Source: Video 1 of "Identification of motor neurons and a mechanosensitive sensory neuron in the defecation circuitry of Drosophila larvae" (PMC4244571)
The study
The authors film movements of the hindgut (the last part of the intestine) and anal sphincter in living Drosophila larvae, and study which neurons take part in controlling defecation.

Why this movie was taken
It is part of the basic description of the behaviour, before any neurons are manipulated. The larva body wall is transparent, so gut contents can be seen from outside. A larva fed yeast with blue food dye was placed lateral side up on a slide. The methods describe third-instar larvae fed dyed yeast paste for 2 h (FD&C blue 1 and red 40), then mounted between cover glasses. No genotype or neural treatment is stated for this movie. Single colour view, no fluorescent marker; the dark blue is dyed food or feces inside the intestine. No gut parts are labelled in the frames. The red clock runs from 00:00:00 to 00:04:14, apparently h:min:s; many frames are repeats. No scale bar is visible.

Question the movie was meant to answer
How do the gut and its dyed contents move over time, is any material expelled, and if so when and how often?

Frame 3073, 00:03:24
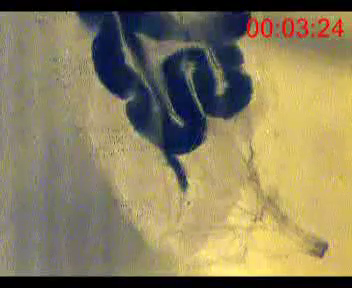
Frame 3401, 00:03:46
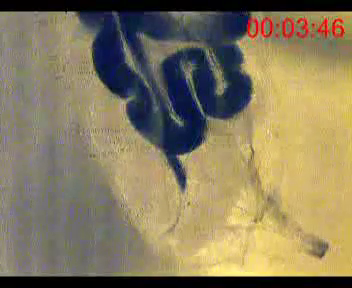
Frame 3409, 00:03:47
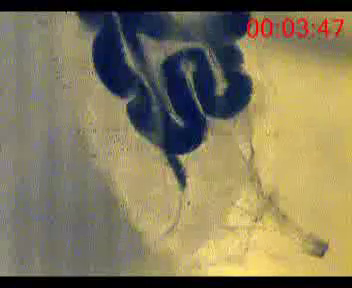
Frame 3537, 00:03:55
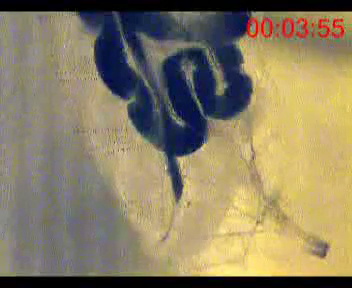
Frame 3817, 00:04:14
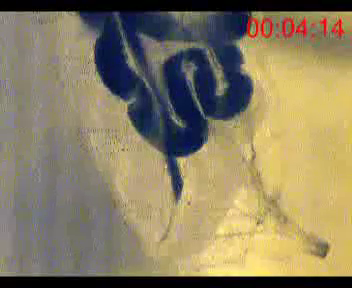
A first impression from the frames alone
Two expulsion-like waves start but reverse before a bolus is released. Seen: near 00:03:30 and 00:03:56 the column lengthens toward the anus, its end swells and the part beside the loop thins, as at the start of the completed defecations. The tip then draws back, no bolus separates and no fresh feces appear. Inference: starting the squeeze and committing to release may be separate steps, with a gate at the rectal entrance or a minimum drive needed to pass it. The background does not mention aborted attempts. A weak squeeze, or a tube changing length or angle, could look similar.

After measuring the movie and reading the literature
Late gut squeezes expel little or nothing
In one film of one fly larva, two of six clear gut squeezes push the contents towards the anus and let them slip back with no pellet leaving, while two earlier ones expel only small plugs and the first two expel full pellets.

What cannot be tested comes first: muscle force, sphincter opening and motor-neuron activity are invisible in this film, so why some squeezes fail stays open.

What is seen: near 3:30 and 3:56 the hindgut column advances 16 and 18 px, narrows beside the loop by 1.6 and 3.6 px, swells slightly and returns within about two seconds. Quiet jitter is near half a pixel, and spiracles and loop move at most 0.7 px. No bolus separates and no new feces appear outside. At 211 s a thin streak in the canal may be trace dye or the closed canal.

The whole film changes the picture. There are six clear waves in this one larva: two full expulsions at about 0 and 37 s, two that release small plugs at 120 and 155 s, and the two flagged. The reader passed over the middle pair. Canal darkness rises to 37 and 69 in that pair but stays within quiet range in the last two. In all four small waves the main column springs back, so drawing back is not special to failures.

My best account, an inference, is that late squeezes carry contents less far and a closing ring cuts off only what has passed the canal entrance. Tip travel fits: at least 36 px, then 27 and 28, then 16 and 18. Minimum neck width fits too, but it is mixed up with a neck that widens at rest through the film. Narrowing from rest goes against the account: the 237 s failure narrowed 3.6 px, more than either small success (2.0, 2.3). Waves at 120, 211 and 237 s reach almost the same row with different outcomes, which leaves a separate gate possible. Simple lack of contents fits poorly, since dye was greater before the failures than before the small successes. One animal, five measured events, irregular intervals and a pressed mount limit every reading.

The other movies opened do not test it. Their neural peaks are uniformly strong, which gives no support for graded drive.

The paper says each sequential contraction expelled feces and cites this movie. Fig. 1C shows one complete event and Fig. 1D contraction peaks that fall in height; Fig. 4H has small unmentioned calcium peaks. Linking them to weak waves is my guess. The film qualifies the sentence: two of six waves expelled no bolus. Worm mutants that skip expulsion while cycling are known; what is left is a direct view in one fly larva. Unpressed larvae with dye and muscle calcium together would decide.

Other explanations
Separate gate at the rectal entrance (about 20%). For: 3 waves reach rows 206-207, 1 releases a plug and 2 do not; narrowing from rest does not predict release. Against: total tip travel does differ (27 against 16-18 px); canal opening not visible. Not excluded.
Amount or consistency of contents (about 15%). For: the one measured full expulsion had most dye (46.9k). Against: the 2 failures had more dye (28-30k) than the 2 small successes (15-21k), though the dye sum may include lighting and posture drift. Stickier contents cannot be tested.
Back-pressure at the anus from feces or cover glass (about 12%). For: feces cloud at the anus and pressed mounting. Against: 2 plugs left after that cloud formed.
Body movement, tilt or focus (about 3%). Against: at most 0.7 px shift at the peaks. Slow shifts at 62-86 and 160-175 s probably are posture.

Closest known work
Nearest opened: PMC10988289 (passages). C. elegans sams-1 mutants with age frequently skip the expulsion step while cycles go on. Same: cycle without expulsion. Left as new: a fly larva with no stated manipulation, and a direct view of contents advancing then returning; 2 events in 1 animal.
PMC4244571 (source, opened in part): same larva; describes only complete expulsions.
PMC13671641 (opened, passages): infected female adult flies, fewer gut contractions and less defecation; no single-wave view.
PMC4699737 (opened, keyword passages): adult fly defecation; no single-wave record found.
PMC10245550, PMC8821699, PMC9120479 (abstracts only, not opened): chick hindgut waves coupled to cloacal contraction; weaker cyclic gut movements in zebrafish larvae; all-or-none enteric spikes in worms.
Searches covered openly licensed titles and abstracts only.

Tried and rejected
A fixed darkness threshold drifted with lighting; replaced by row-wise background after registration. First registration script crashed. Frame differences could not reveal repeated frames because of compression noise. Tip shifts at 62-86 and 160-175 s rejected as waves because the body steps with them. Ranking outcomes by neck narrowing from rest failed (2.0, 2.3 px for small plugs; 1.6, 3.6 px for none). Video 6 dendrite pixels were not used as an opening measure, as their baseline drifts; an isolated late dendrite peak near 209 s without a hot soma was not pursued.

